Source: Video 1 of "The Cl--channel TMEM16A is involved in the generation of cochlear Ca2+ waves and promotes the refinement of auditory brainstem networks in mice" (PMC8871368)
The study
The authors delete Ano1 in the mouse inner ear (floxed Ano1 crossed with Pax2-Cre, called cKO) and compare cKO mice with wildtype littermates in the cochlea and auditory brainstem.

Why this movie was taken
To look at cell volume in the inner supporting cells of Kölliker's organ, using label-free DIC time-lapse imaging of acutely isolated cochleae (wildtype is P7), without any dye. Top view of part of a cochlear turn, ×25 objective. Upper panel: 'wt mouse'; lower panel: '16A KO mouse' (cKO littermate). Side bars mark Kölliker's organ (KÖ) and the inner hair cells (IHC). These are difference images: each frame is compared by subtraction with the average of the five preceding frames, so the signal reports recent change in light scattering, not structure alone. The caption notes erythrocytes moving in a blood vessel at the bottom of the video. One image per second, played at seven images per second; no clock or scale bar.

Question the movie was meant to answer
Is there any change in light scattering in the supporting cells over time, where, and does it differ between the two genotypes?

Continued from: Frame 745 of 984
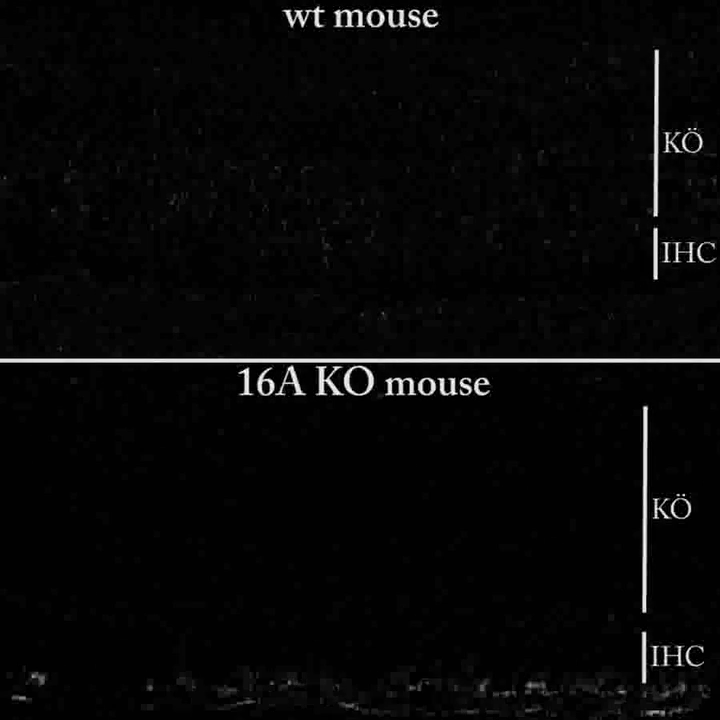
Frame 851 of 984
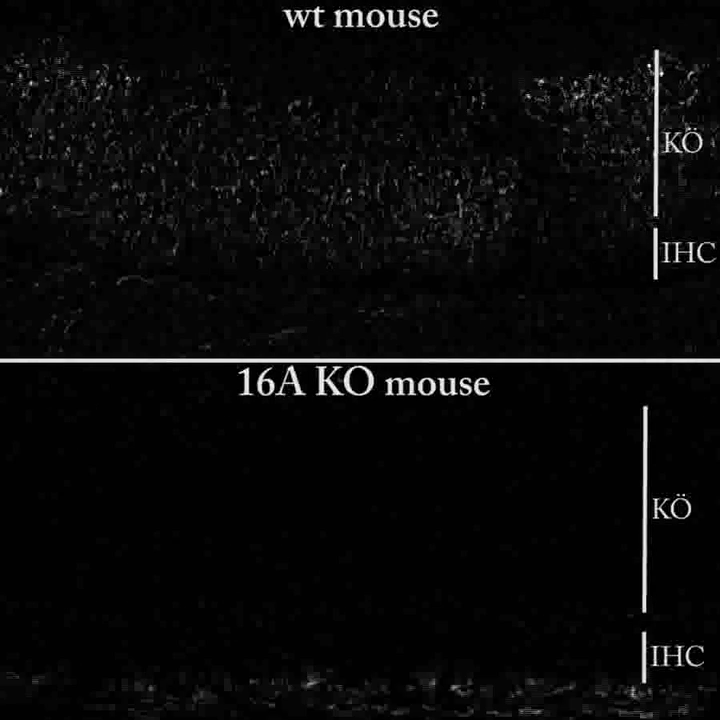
Wildtype supporting cells run two more volume events, and the two spread differently. In the first, a group off mid-turn, strongest toward the IHC side, responds first. It then goes dark while cells on both sides of it light up, and the event ends in a compact, strong group at the far margin. A quiet core with active flanks supports ATP and gap junctions recruiting neighbours in both directions, so the one-way passage seen earlier is not a fixed rule.

After near-silence, two small foci start the second event, one at the far margin and one near the IHCs. Within about two seconds, two more groups light up along that margin toward the opposite end, with quiet cells between them, and a further group follows nearer the IHCs there. Change now fills much of the organ's width over most of the turn, apart from a narrow dark gap near the first IHC-side focus. This event is better explained by several ATP releases close together, each recruiting neighbours, than by spread from one site. Darkness means only that volume change has slowed, not that volume has recovered. Faint outlines sharpening beyond the IHCs suggest some tugging or tissue shift.

TMEM16A-deficient supporting cells form no patch during either event, while nearby vessel signal continues.

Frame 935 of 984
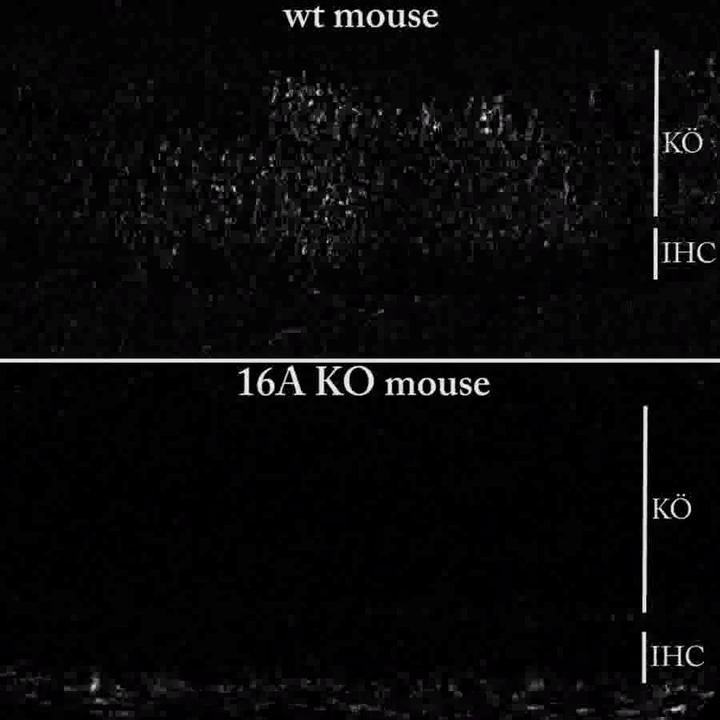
Wildtype supporting cells finish the previous event, run a small local one, and then launch another large event. Mid-turn activity breaks up and fades, while a compact, strong group responds last at the far margin of one end. A small mid-turn group then starts on the IHC side, extends part way across the organ and dies away within a few seconds without spreading along the turn. This suggests that some ATP releases recruit few cells, perhaps because little is released or neighbours are still recovering.

After near-silence, cells near the end that responded last start the next event, across most of Kölliker's organ. Before that activity reaches mid-turn, a separate group lights up on the IHC side close to where the small event had been. The first end then quiets as activity occupies much of mid-turn. Recruitment through ATP and gap junctions fits the filling-in, but at least two foci contribute. K+ would probably reach mid-turn IHCs too. Outlines beyond the IHCs change little, so tissue drift is a poor explanation.

TMEM16A-deficient supporting cells form no patch through either the small or the large wildtype event, while vessel signal continues, again supporting a need for the channel.

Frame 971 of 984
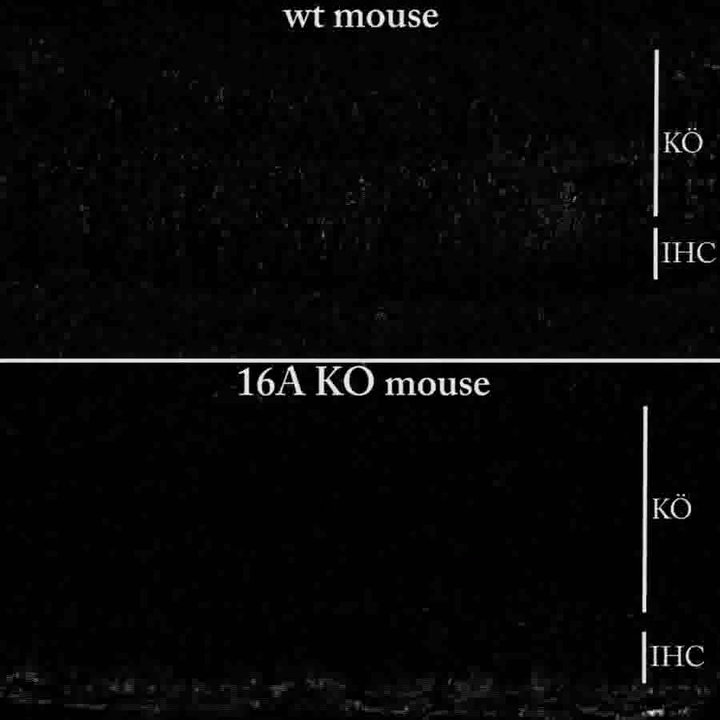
Wildtype supporting cells pass the large event from mid-turn toward one end of Kölliker's organ, then let it die out. Cells on the opposite side of mid-turn quiet first, as new activity fills most of the organ's width further along. A separate group also changes at the far margin of the opposite end, across a nearly silent stretch. The main path fits recruitment by ATP and gap junctions, but the distant group is better explained by a second focus. Activity then shrinks to a marginal and a central remnant before fading, probably as Ca2+ falls and TMEM16A closes. Arc-like outlines beyond the IHCs fade with it, so shrinking cells may tug their neighbours.

A weak group now on the IHC side, in the region that quieted first, could start another event, but is too faint to count.

TMEM16A-deficient supporting cells form no patch while vessel signal continues. Repeated wildtype events against persistent mutant silence support a need for the channel in volume change, although only one preparation per genotype is shown.

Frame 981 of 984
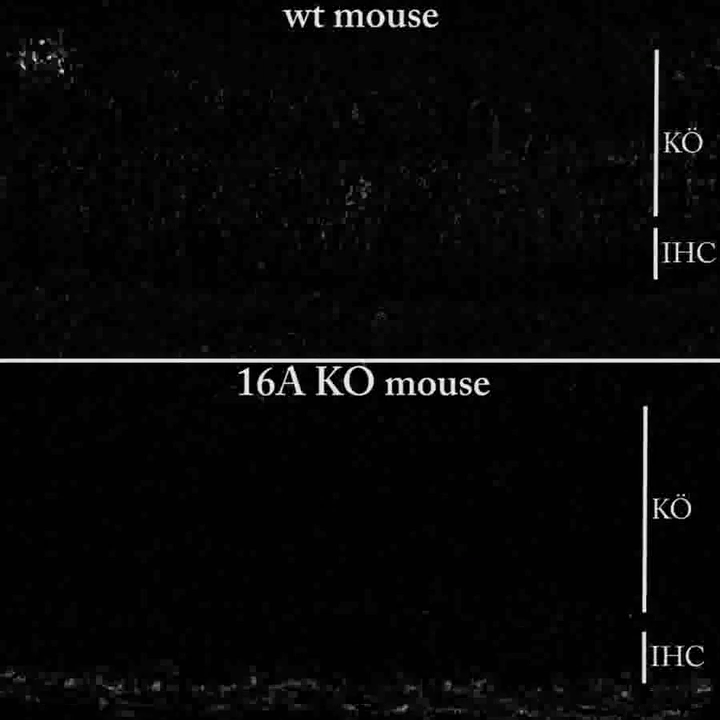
Wildtype supporting cells start a new local change at the margin of Kölliker's organ farthest from the IHCs, near one end of the turn. A compact, strong group appears abruptly there, where only a few faint points lay before. This probably reflects a fresh ATP release opening TMEM16A in a few coupled cells, which then lose Cl-, K+ and water. It is small and close to the edge of the epithelium, so a brief local movement cannot be excluded, and no spread is visible yet.

The weak IHC-side group toward the opposite end, which I flagged as a possible start, fades without visibly recruiting neighbours, so it does not count as an event. A faint mid-turn cluster strengthens slightly, but too little to interpret. The new group lies far from both, which favours an independent focus over propagation.

TMEM16A-deficient supporting cells remain silent while vessel signal continues, so the genotype contrast holds as the movie nears its end.

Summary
Kölliker's organ is an intermittently active epithelium. From other work, its supporting cells release ATP, which raises Ca2+ and opens TMEM16A. Cl-, K+ and water then leave, and the cells shrink; the K+ depolarizes nearby IHCs (PMC7015667). This movie shows only the volume step, as changed light scattering.

The first image is held until about frame 40, and leftover tissue texture hides most activity until about frame 45. After that a new image arrives about every five frames, so five frames are about one second. Wildtype supporting cells show a first clear local patch at 51, then about ten large episodes, roughly one every 18 seconds and each lasting about 6 to 27 seconds, with a few small local ones between. At their height, about 40 to 67% of the epithelium is changing. Near-silence separates most episodes (for example 215 and 745). Some spread in order: after frame 635, activity crosses about three quarters of the visible turn in roughly 14 seconds, and around 775 a quiet core lies between active flanks. Others, such as those around 91 and 835, light up at several separated foci. Both patterns fit local ATP releases that recruit neighbours; in other work, loss of connexin 26 makes shrinkage events smaller without abolishing them (PMC10298803).

TMEM16A-deficient supporting cells form no patch throughout. Their only local change is two tiny spots at the IHC border, around 91 and 475, always at the same place and never spreading.

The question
Yes: wildtype supporting cells repeatedly change light scattering within Kölliker's organ, from its far margin to the IHC side, and TMEM16A-deficient cells show no coordinated change. Frames 51, 191, 361, 851 and 935 show the contrast; 215 and 745 show wildtype pauses, when the genotypes look alike.

The movie answers clearly for these two preparations, but only partly for the genotypes. One cochlea represents each. The mutant texture is weaker, about 0.6 of the wildtype's; wildtype-sized events reduced in that proportion would still stand out, but small ones might be lost. Moving erythrocytes prove that the panel registers motion, not equal sensitivity in Kölliker's organ. Shrinkage, ATP, Ca2+ and Cl- current were not measured here.

The missing step could lie in two places. In the study's companion Ca2+ movie, wildtype waves cover most of the epithelium, while the mutant keeps only small local Ca2+ events. Mutant cells may thus lack both the channel that lets them shrink and the spread that would recruit many cells at once. Elsewhere, supporting cells lacking TMEM16A failed to shrink even when P2RY1 was stimulated directly (PMC7015667), which favours a direct need for the channel.

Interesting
1. The margin farthest from the IHCs often forms the brightest band (191, 361, 635). Averaged over the movie, however, it changes little more than the middle of the organ, and no more once its coarser texture is allowed for. Cells there may respond more in unison rather than more strongly, but that is a guess. Test with raw DIC volume measurements and uniform ATP.

2. Events differ in starting place, direction and size; small mid-turn groups (545, 895) died without spreading along the turn. Recent activity may leave cells refractory, or ATP release may vary. Variability is clear, refractoriness a guess. Test with paired local ATP puffs at different intervals, alongside Ca2+ imaging and gap-junction block.

3. Cell outlines beyond the wildtype IHCs sharpen during some large events (181, 355, 445) but hardly in others, and faintly in some quiet stretches. Shrinking cells may pull on their neighbours, perhaps stimulating them mechanically; tissue shift and incomplete subtraction are possible, so confidence is low. Test by tracking displacement in raw DIC with Ca2+ imaging, with and without TMEM16A block.

